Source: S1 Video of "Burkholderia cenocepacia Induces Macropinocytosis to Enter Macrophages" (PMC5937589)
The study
The authors add the bacterium B. cenocepacia, an opportunistic pathogen, to cultured mouse bone marrow-derived macrophages (from BALB/c mice) and study how the bacteria get into these cells, using electron microscopy, live imaging, inhibitors and a bacterial secretion-system mutant.

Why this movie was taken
To follow live the interaction between macrophages and bacteria. The bacteria are strain MH1K, a gentamicin-sensitive wild-type derivative of clinical isolate K56-2, added at 100 per macrophage; no inhibitor is mentioned for this movie. Phase contrast, 60x lens, single grey-scale view, no fluorescent marker. Bacteria were with the cells for 5 min, then about 20 min were recorded. The frame interval is unsure: the paper gives 10, 15 and 30 s in different places; about 121 distinct frames would fit 10 s. The file is a small crop (72 by 104 pixels) with many repeated frames. No clock, labels or scale bar are visible in the first and last frames.

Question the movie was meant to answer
What do the macrophage, its surface and the bacteria do, and how do they interact, over the recording?

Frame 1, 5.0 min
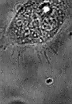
The system is a mouse bone marrow-derived macrophage meeting *B. cenocepacia*. Macrophages sample their surroundings with actin-driven filopodia, ruffles and lamellipodia. In other work, receptor contact triggers local actin assembly that wraps membrane around a particle (phagocytosis), while ruffles that fold back and fuse take in fluid and bystander particles (macropinocytosis). This bacterium can survive inside macrophages, so its entry route matters. The recording tests whether it is caught by surface extensions, drawn in by ruffling, or swims into contact itself.

Five minutes after the bacteria were added, the macrophage is spread and adherent. Its thick body is crowded with granules and vesicles, probably endosomes, lysosomes and lipid droplets, and a rounded, mottled region may be the nucleus. One strongly refractile body could be a large vacuole, but phase contrast alone cannot identify it. A thin, organelle-poor margin borders the body, and fine, straight processes project from it onto the substrate; they could be exploring filopodia or retraction fibres left by a withdrawn edge, which only their movement will separate.

A short, dense rod, probably a bacterium and possibly a dividing pair, lies beyond the tips of these processes with no visible contact. Other dark bodies near the cell may also be bacteria. No uptake is evident yet.

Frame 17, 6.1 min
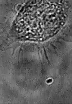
The macrophage draws its body slightly inward while its fine processes stay anchored. The lower and left margins of the body retreat and the lower edge sharpens, yet the longest process keeps its tip in place as more of its base is exposed. This favours retraction fibres, with actomyosin tension probably pulling the body in against adhesions at the fibre tips; stable filopodia are not excluded. Granules shuffle among themselves, as expected from motor transport and cytoplasmic jostling.

The bright refractile body I called a possible vacuole crosses the cell, passes its left edge and is gone within about half a minute. It is more likely an out-of-focus bacterium drifting or swimming above the cell. The dark body to the right of the cell also leaves, so free bacteria probably pass by without being held.

The dense rod keeps its place and orientation, so it is probably stuck to the substrate. The processes do not reach it, and no capture or ruffling is visible.

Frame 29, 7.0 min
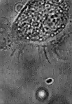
The macrophage is now spreading and withdrawing at once. At its lower right, a faint curved edge advances outward in steps by roughly two lengths of the dense rod, and dark, irregular folds develop behind it. This is probably a thin lamella pushed out by branched-actin assembly, with ruffles rising on it, although it could belong to a neighbouring cell outside the view. Similar folds thicken at the lower left, while the granular body pulls back from that corner and leaves organelle-poor cytoplasm. I see no bacterium in these folds, so they could be ordinary ruffling rather than a response to contact.

The longest process keeps its tip almost fixed and bends slightly, which further supports an anchored retraction fibre over a searching filopodium.

Another refractile, out-of-focus body appears near the dense rod and moves on past it within one frame step, probably a bacterium swimming or drifting above the substrate. The rod itself stays put, untouched by the cell.

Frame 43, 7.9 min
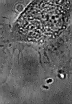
The macrophage drives its thin lamella toward the stuck bacterium, then the front loses its order. For about half a minute the curved edge at its lower right advances by one to one and a half rod lengths, then by 7.8 min breaks into irregular folds. Branched actin probably pushes this sheet, and the folds suggest poorly attached membrane lifting into ruffles. A rod-shaped refractile body, probably a bacterium slightly out of focus, lies over the front at 7.5–7.7 min, just before the folds appear, and a refractile body, probably the same one, sits beyond them at 7.9. It could have disturbed the edge, but contact is unproven and folds also form away from it. The bright rim of the adjoining body fades, as if the cell is flattening there, while its upper-left margin draws in. The lower-left folds disperse.

A second dark process now stands beside the long one, where only faint lines ran before. Its growth or thickening within a few frames suggests a new filopodium or fold, so not every process is a passive retraction fibre.

A second bacterium-like rod appears in focus beside the stuck one between consecutive frames, so it arrived by swimming, drifting or settling rather than by division. I see no uptake.

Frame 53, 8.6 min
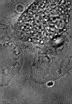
The macrophage's lamella has re-formed its front and reached the stuck bacterium. A short stretch of edge beside the rod appears first, then the sheet fills out into a broad lobe with a continuous thin rim, its left side running back toward the cell body. This makes a neighbouring cell a less likely source. Branched actin probably drives the advance. As the rim meets the rod, the rod shifts outward by about half its length, mostly in the last step. This is the first convincing contact, and it looks more like pushing than capture. I see no cup or inward pull, though a membrane fold thinner than the resolution would be missed.

The long process bends and its outer part gives way to the lobe's left margin, so the sheet probably spread along or absorbed it.

The second rod swings against the first, then leaves, so it was free or only briefly attached. The nearby refractile body moves away, and another appears over the cell's lower margin in the last frame, probably a bacterium passing above.

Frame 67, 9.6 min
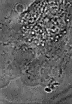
The macrophage keeps spreading its lamella, and membrane now piles up where it meets the stuck bacterium. The lobe widens to the left and meets another faint edge there, making a scalloped front, while dark folds develop inside it. Branched actin probably drives both.

The rod moves outward by nearly one more length and turns as it goes, so the advancing edge is probably still pushing it and its attachment is loose. A small dark fold appears just behind it at about 9.0 min and grows into an irregular cluster by 9.6 min. This could be contact-triggered ruffling, but ruffles also form away from the rod, and one elongated element could be a second bacterium. The rod still lies at the outer side of the folds, with no visible enclosure.

The refractile body at the cell's lower margin crosses leftward and away, supporting a passing bacterium. Another appears briefly beside the rod, after the fold had begun, so it probably did not start it.

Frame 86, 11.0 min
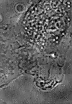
The macrophage turns from pushing the bacterium to folding membrane around it. The irregular cluster behind the rod lengthens and joins the rod by about 10.1 min, then merges with the lamella's edge into one thick, curved ridge. By 11.0 min a bright-edged rim runs outside a dark body, probably the same bacterium, which now lies about one rod length inward of where the rod was. This is the first good evidence of wrapping. Branched actin is probably raising the ridge, but I cannot tell a phagocytic cup from a ruffle that happened to fold over the rod, nor whether it has closed. The rod is hard to separate from the folds after 10.3 min.

The lobe's left margin withdraws over the same period, leaving dark folds and a narrower lamella, so growth is concentrating near the bacterium while nearby membrane collapses.

Other bacteria still pass freely: one rod appears ahead of the cell at 10.5 min and is gone in the next frame, and a refractile body crosses over the lamella at the end.

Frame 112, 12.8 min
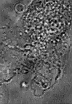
The macrophage compacts its ridge and pushes fresh membrane past it, so the presumed bacterium probably now lies inside the cell's outline. Between 11.5 and 11.8 min the ridge shrinks inward to a short cluster, and a smooth, organelle-free lobe appears beyond it, then narrows and notches by 12.8 min. It could be a thin actin-driven sheet or a pressure-driven bleb. The dark body of the earlier ridge is not distinct while the cluster forms; from about 12.3 min a dark, ringed body stands out there, just behind the margin, which fits a bacterium in a closing cup or new vacuole. A fold or empty macropinosome would look similar, so internalization is possible but unproven.

From 11.6 min the lamella's right margin thickens into a dark band that lasts through 12.8, probably a ruffle. By 12.5–12.8 min granules spread from the body into the lamella, so cytoplasm and organelles are following the advance.

The refractile body over the lamella travels only slowly until 11.5 min and then fades from view, either leaving focus or settling; it draws no membrane around it. Larger refractile bodies, probably out-of-focus bacteria or clumps, cross the cell from 11.8 min and change place in every frame; none is visibly held.

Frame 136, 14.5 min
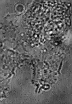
The macrophage now pulls back its front and probably puts its edge under tension. The smooth lobe narrows from 13.4 min as a dark spike rises along its left side, collapses to that spike by about 14.0 min, and then crumples into short folds. This favours a thin sheet losing support over a bleb. Beside it, from 13.6 min, a concave arch forms between the lamella and the lower-left extension, as expected from actomyosin pulling between anchored regions, and its line is beaded by 14.5 min. Granules withdraw toward the body, leaving clearer cytoplasm behind, so the earlier organelle advance has reversed.

The presumed bacterium cannot be followed through this collapse. The dark ringed body is still distinct at 13.5 min, breaks into light and dark bands at 13.6–13.8 and is lost by 14.0. Bright-centred loops curl up near its old position from 14.3 min, and one stands out at 14.5. The loop could be a curled ruffle, a forming macropinosome or the bacterium's compartment, so the case for internalization weakens.

The right-hand band fades by about 14.0 min, then returns as a straight edge. Refractile bodies, probably bacteria, still pass without being held.

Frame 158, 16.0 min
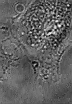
The macrophage continues to withdraw its lamella, gathering the surplus membrane into folds. The front's spikes and bright-centred loop compress into a compact cluster by 15.0 min, are drawn inward, and by 15.5 min form one ridge along the left margin and tip. By 16.0 min the ridge has broken up, and the tip folds lie more than a rod length behind the old front. Actin disassembly and actomyosin pulling probably drive this. The loop did not last, so it was more likely a curled ruffle than a sealed compartment.

A different ring curls up on the left margin from 15.5 min and stands out by 16.0 min. It could be a ruffle closing into a macropinosome or a bacterium wrapped in membrane, but I see no bacterium entering it, and the original rod remains lost.

The lower-left extension also loses its smooth arched edge after 15.2 min and retreats into scattered folds, so the cell is withdrawing on both sides. A refractile body, probably a bacterium, passes just beyond the lamella tip at 15.0 min without being held.

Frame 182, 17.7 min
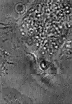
The macrophage makes one brief new protrusion, then withdraws it as folds inside the lamella condense into a ringed body. A smooth, rimmed lobe stands at the lower right at 16.3–16.6 min, narrows by 16.9, draws in with a dark folded tip through 17.1 and is lost by 17.5, so branched actin can still push a sheet that contraction or weak adhesion soon undoes. The left-margin ring flattens over the same period into a smooth, concave ridge, so it was more likely a curled ruffle than a sealed macropinosome or wrapped bacterium.

Folds along the lobe's inner side shrink to a small bright spot by 17.1 min, and at that place a bright body with a dark rim stands from 17.4 to 17.7, nearly still. Its origin among folds favours a closing macropinosome or membrane pocket over a bacterium floating above; in other macrophages most macropinosomes form where neighbouring ruffles collide (PMC8355319). I see no rod enter it, and sealing is not visible.

Granules move into the clear left margin and slightly into the lamella, so organelles again follow. The lower-left extension thins to scattered remnants. A separate thin-rimmed sheet enters from beyond the lamella tip, at the lower left, at 17.0 min and advances about two rod lengths by 17.7; it is probably a neighbour's lamella.

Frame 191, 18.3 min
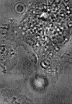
The macrophage pushes a thin sheet out past the ringed body at its lamella tip, so the body now lies behind the cell's front. Branched actin probably drives the sheet: a faint lobe appears at 17.9 min, stands out with a thin, scalloped rim at 18.1 and narrows by 18.2, repeating the short protrusions seen earlier. By 18.3 min a refractile body hides its end, so its fate is unclear.

The ringed body holds its place to within a small fraction of its width while its bright centre narrows to a crescent beside a small dark core. Out-of-focus bodies cross a large part of the field between frames, so it is unlikely to be a bacterium swimming above. A macropinosome, a folded ruffle or a bacterium in a membrane pocket all remain possible, and I saw no rod enter.

A few granules approach the body along the lamella, and the left ridge thins to a narrow curved edge. A thin arched margin returns toward the lower left at 18.1–18.2 min, so withdrawal there has paused.

The separate sheet at the lower left fills with granules from 17.8 min and stops advancing, and by 18.2–18.3 its smooth rim roughens. Its own granules fit a neighbouring cell that extends and falters much as this one does.

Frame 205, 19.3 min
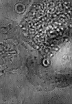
The macrophage spreads a broad lamella beyond the ringed body, which now looks more like a closed compartment. The sheet was not lost behind the refractile body: its thin rim advances from 18.5 to 18.8 min, then holds its reach through 19.2, with only a faint trace by 19.3. This outlasts the recent brief lobes, so adhesion probably now balances branched-actin pushing and contraction. The left ridge disappears after 18.5 min, and its membrane may have unfolded into the sheet.

The ringed body rounds from a crescent into a dark core within a bright ring and dark rim by 19.2 min, edging inward by a fraction of its width as granules gather behind it. That fits a macropinosome or phagosome sealing and beginning inward transport, and the core could be a bacterium. However, focus can also darken a vacuole's centre, no rod was seen entering, and fusion with the granules is not visible.

The neighbour's sheet at the lower left withdraws in folds and has left the view by 19.3 min, so the two cells' edges are moving independently. The refractile body leaves gradually, unheld; a larger shadow then covers the right side.

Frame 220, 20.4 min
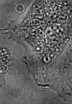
The macrophage draws the ringed body inward while its lamella keeps spreading on one side and folds at the tip. The body moves toward the granules by nearly half its width, mostly after 20.0 min, and by 20.4 it is smaller and touches them. This fits a macropinosome or phagosome carried by motors or retrograde flow and losing fluid; in other bone marrow-derived macrophages macropinosomes shrink to about a fifth of their volume in ten minutes (PMC9203271). A focus shift could also shrink it. Its dark core persists, centred and without turning, so a freely tumbling bacterium is not seen, though a fixed one is possible; fusion with granules is not resolved.

With the shadow gone, the thin front is still in place at 19.7 min, and its right part pushes out about two rod lengths by 20.2, with a small refractile body of unknown nature in the new lobe at 19.8–20.0. From 20.0 min the tip thickens into a short dark band, and folds appear along the left margin by 20.4. The band is probably edge membrane lifting into a ruffle, since it darkens in place, but a rod lying against the rim is possible.

At the lower left, folds compact outward into a granule-filled mass, leaving clear space behind. Some of what I called this cell's extension may therefore belong to a neighbour.

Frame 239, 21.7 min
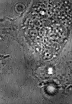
The macrophage draws the ringed body in among its granules while its lamella front contracts and ruffles. The body keeps moving slowly inward until about 21.0 min, then nearly stops, its dark core persisting; by 21.7 granules flank it and a thin curved margin lies just outside it. That fits a macropinosome or phagosome carried by motors or retrograde flow, but neither fusion nor a bacterium inside is proven.

The dark band at the tip gains bright borders, arches by 21.1 min and shortens to a tilted, kinked fold by 21.4–21.5, as irregular folds spread along the neighbouring edge and the front's right part withdraws by about two rod lengths. This bending favours a membrane ruffle over a rigid rod. The cell body's pointed left side also rounds up, probably through actomyosin tension.

The granule-filled mass at the lower left leaves the view by 21.3 min, strengthening the case for a neighbour. A rod then stays near its site, perhaps an attached bacterium; another rod beyond the tip appears only at 21.5 min, and refractile bodies pass over the lamella, with no capture visible.

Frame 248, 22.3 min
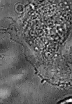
The macrophage smooths its lamella and gathers the edge into a taut, continuous border. Folds inside the sheet clear by 21.8 min, and from 22.0 the left margin darkens into concave arcs meeting at small dark nodes. This fits actomyosin tension between anchored points, though a slight focus shift could sharpen the edge. The line runs back toward the lower-left processes, so at least part of that arch probably belongs to this cell after all. At the right of the front, fresh irregular folds by 22.3 min show ruffling continues.

A short, dark, kinked body at the tip keeps nearly the same place throughout and is what is left of the bent tip band, so it is more likely a pinned fold than a bacterium. A smaller one farther up the margin sits where two arcs meet and is probably another anchored node.

The ringed body stays at the lower border of the granules, its core fainter at 22.0–22.2 min but still visible, as fine granules spread into the lamella base. The rod I thought attached at the lower left shortens at the view's edge and is gone by the end, so its hold was brief or it left focus.

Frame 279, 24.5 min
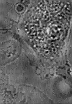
The macrophage is now pulling its lamella back, and membrane gathers at the edge as it shortens. From 22.7 min the front moves slowly inward, by about one rod length, thickening into a dark ridge by 23.4 and arching by 23.8; by 24.5 it has broken into scattered folds. The taut left border breaks up too, so contraction has probably overcome adhesion and actin-driven pushing. The kinked body at the tip merges into the ridge as its left end and the smaller one disappears, favouring membrane folds over held bacteria.

Granules fill the lamella by 23.0 min, then largely return to the body. Through this rearrangement a dark spot with a bright crescent stays at the granules' lower border, least distinct at 23.5–24.2 min and ringed again by 24.5. It is probably the same ringed body, no longer travelling inward, although similar vesicles nearby leave some doubt. A thin dark line among the granules at 23.4–23.8 min could be a mitochondrion or a bacterium, but is soon lost.

Thin-rimmed, granule-containing lobes enter from below from 23.2 min and from the left most clearly after 24.2, probably extensions of neighbouring cells. A dumbbell-shaped refractile body, probably paired bacteria, drifts steadily past the front between 22.5 and 23.0 min without being held.

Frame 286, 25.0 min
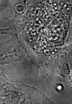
The macrophage keeps gathering its organelles into a more compact body and leaves behind a thin lamella with few of them. Most of this happens between 24.9 and 25.0 min, when the granules' tapering lower boundary becomes blunter and sharper. Actomyosin contraction probably drives it. A ringed body with a dark core, probably the one that came in from the lamella tip, stands clear at that boundary at 24.6–25.0 min, so the compartment has probably lasted with its core, whatever that is, without visible fusion. The lamella's scattered folds mostly fade, while a curved fold at its right straightens into a short dark line, so membrane there is still being rearranged.

The neighbour's rounded lobe loses its smooth rim after 24.6 min and flattens into irregular lines, which fits a collapsing sheet.

A short, tilted dark body at the front keeps its place from 24.5 to 24.9 min and thins to a faint line by 25.0. It sits where the left end of the former ridge lay, so it is probably a remnant fold rather than an attached bacterium. A refractile body, elongated just beyond the front at 24.9 min, is probably the rounder one farther out at 25.0: a bacterium tumbling away, unheld.

Over 20 minutes the macrophage repeatedly extended, ruffled and withdrew, once pushed and perhaps wrapped a bacterium, and probably took one compartment in from its edge, but no bacterium is proven inside it.

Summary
The macrophage surveys its surroundings by pushing out thin sheets, probably with branched actin, and withdrawing them, probably through actomyosin tension and loss of adhesion. Times assume 10 s frames. At 5.0 min its granular body had fine anchored processes, and a probable bacterium sat beyond them. A lamella advanced from about 7 min, reached this rod by 8.6 and pushed it outward, about one and a half rod lengths in all, until 9.6. Membrane then folded at the contact, forming a ridge that perhaps wrapped the rod by 11.0 min. A ringed body stood there from 12.3 but was lost among folds by 14.0. The lamella withdrew from about 13.4 to 16.0 min and made brief lobes at 16.3–16.6 and 17.9–18.2. A broader sheet from 18.5 lasted until it retracted after 22.7. Meanwhile, folds at the lamella tip condensed into a ringed body by 17.4 min, which moved inward to the granules by about 21.0 and probably stayed at their border to the end. Granules repeatedly entered the lamella and returned, leaving a compact body at 25.0 min. Sheets from probable neighbours entered and withdrew at 17.0–19.3 min and returned after 23.2.

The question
The movie answers partly. It clearly shows an active macrophage surface that extends, ruffles and retracts, and an advancing lamella that meets a probably substrate-bound bacterium (8.6 min) and displaces it (to 9.6). Folding around the rod is suggested at 10.1–11.0 min, but a closed cup is not resolved. The ringed body (17.4–25.0 min) arises from folds, rounds up, shrinks and moves inward like a macropinosome or phagosome, but no bacterium was seen entering it. Its core stays centred without turning, unlike the dark rod that changes orientation inside a ring-shaped vacuole in the study's companion movie, so it may hold a fixed bacterium or none. Most other probable bacteria pass unheld, and nearly all cross the view in the same direction, so a current probably carries many of them and swimming into contact is not shown. The movie favours ruffling as the setting for contact, but cannot prove uptake, separate macropinocytosis from phagocytosis, or show that bacteria cause the ruffling, since no uninfected cell is shown.

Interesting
1. The lamella pushes the rod before membrane gathers and joins it (8.6–11.0 min). First contact may not trigger immediate engulfment, perhaps because the rod binds weakly. I am fairly sure of the pushing, less of the wrapping. Labelled bacteria with a membrane and actin reporter, and the secretion mutant, would test this.

2. The ringed body condenses where folds had gathered, stays through a new protrusion, moves inward by more than half its width and then probably rests among the granules with its dark core (17.4–25.0 min). It could be a ruffle-derived macropinosome, with or without a bacterium. Confidence is moderate for a compartment, low for its contents. Fluorescent dextran, labelled bacteria and correlative electron microscopy would tell.

3. Later protrusions differ in lifetime: brief lobes at 16.3–18.2 min, then a sheet lasting about four minutes. Adhesion may set how long membrane remains available for capture. The difference is clear, the cause a guess. Adhesion reporters, myosin inhibition and uninfected controls would test it.

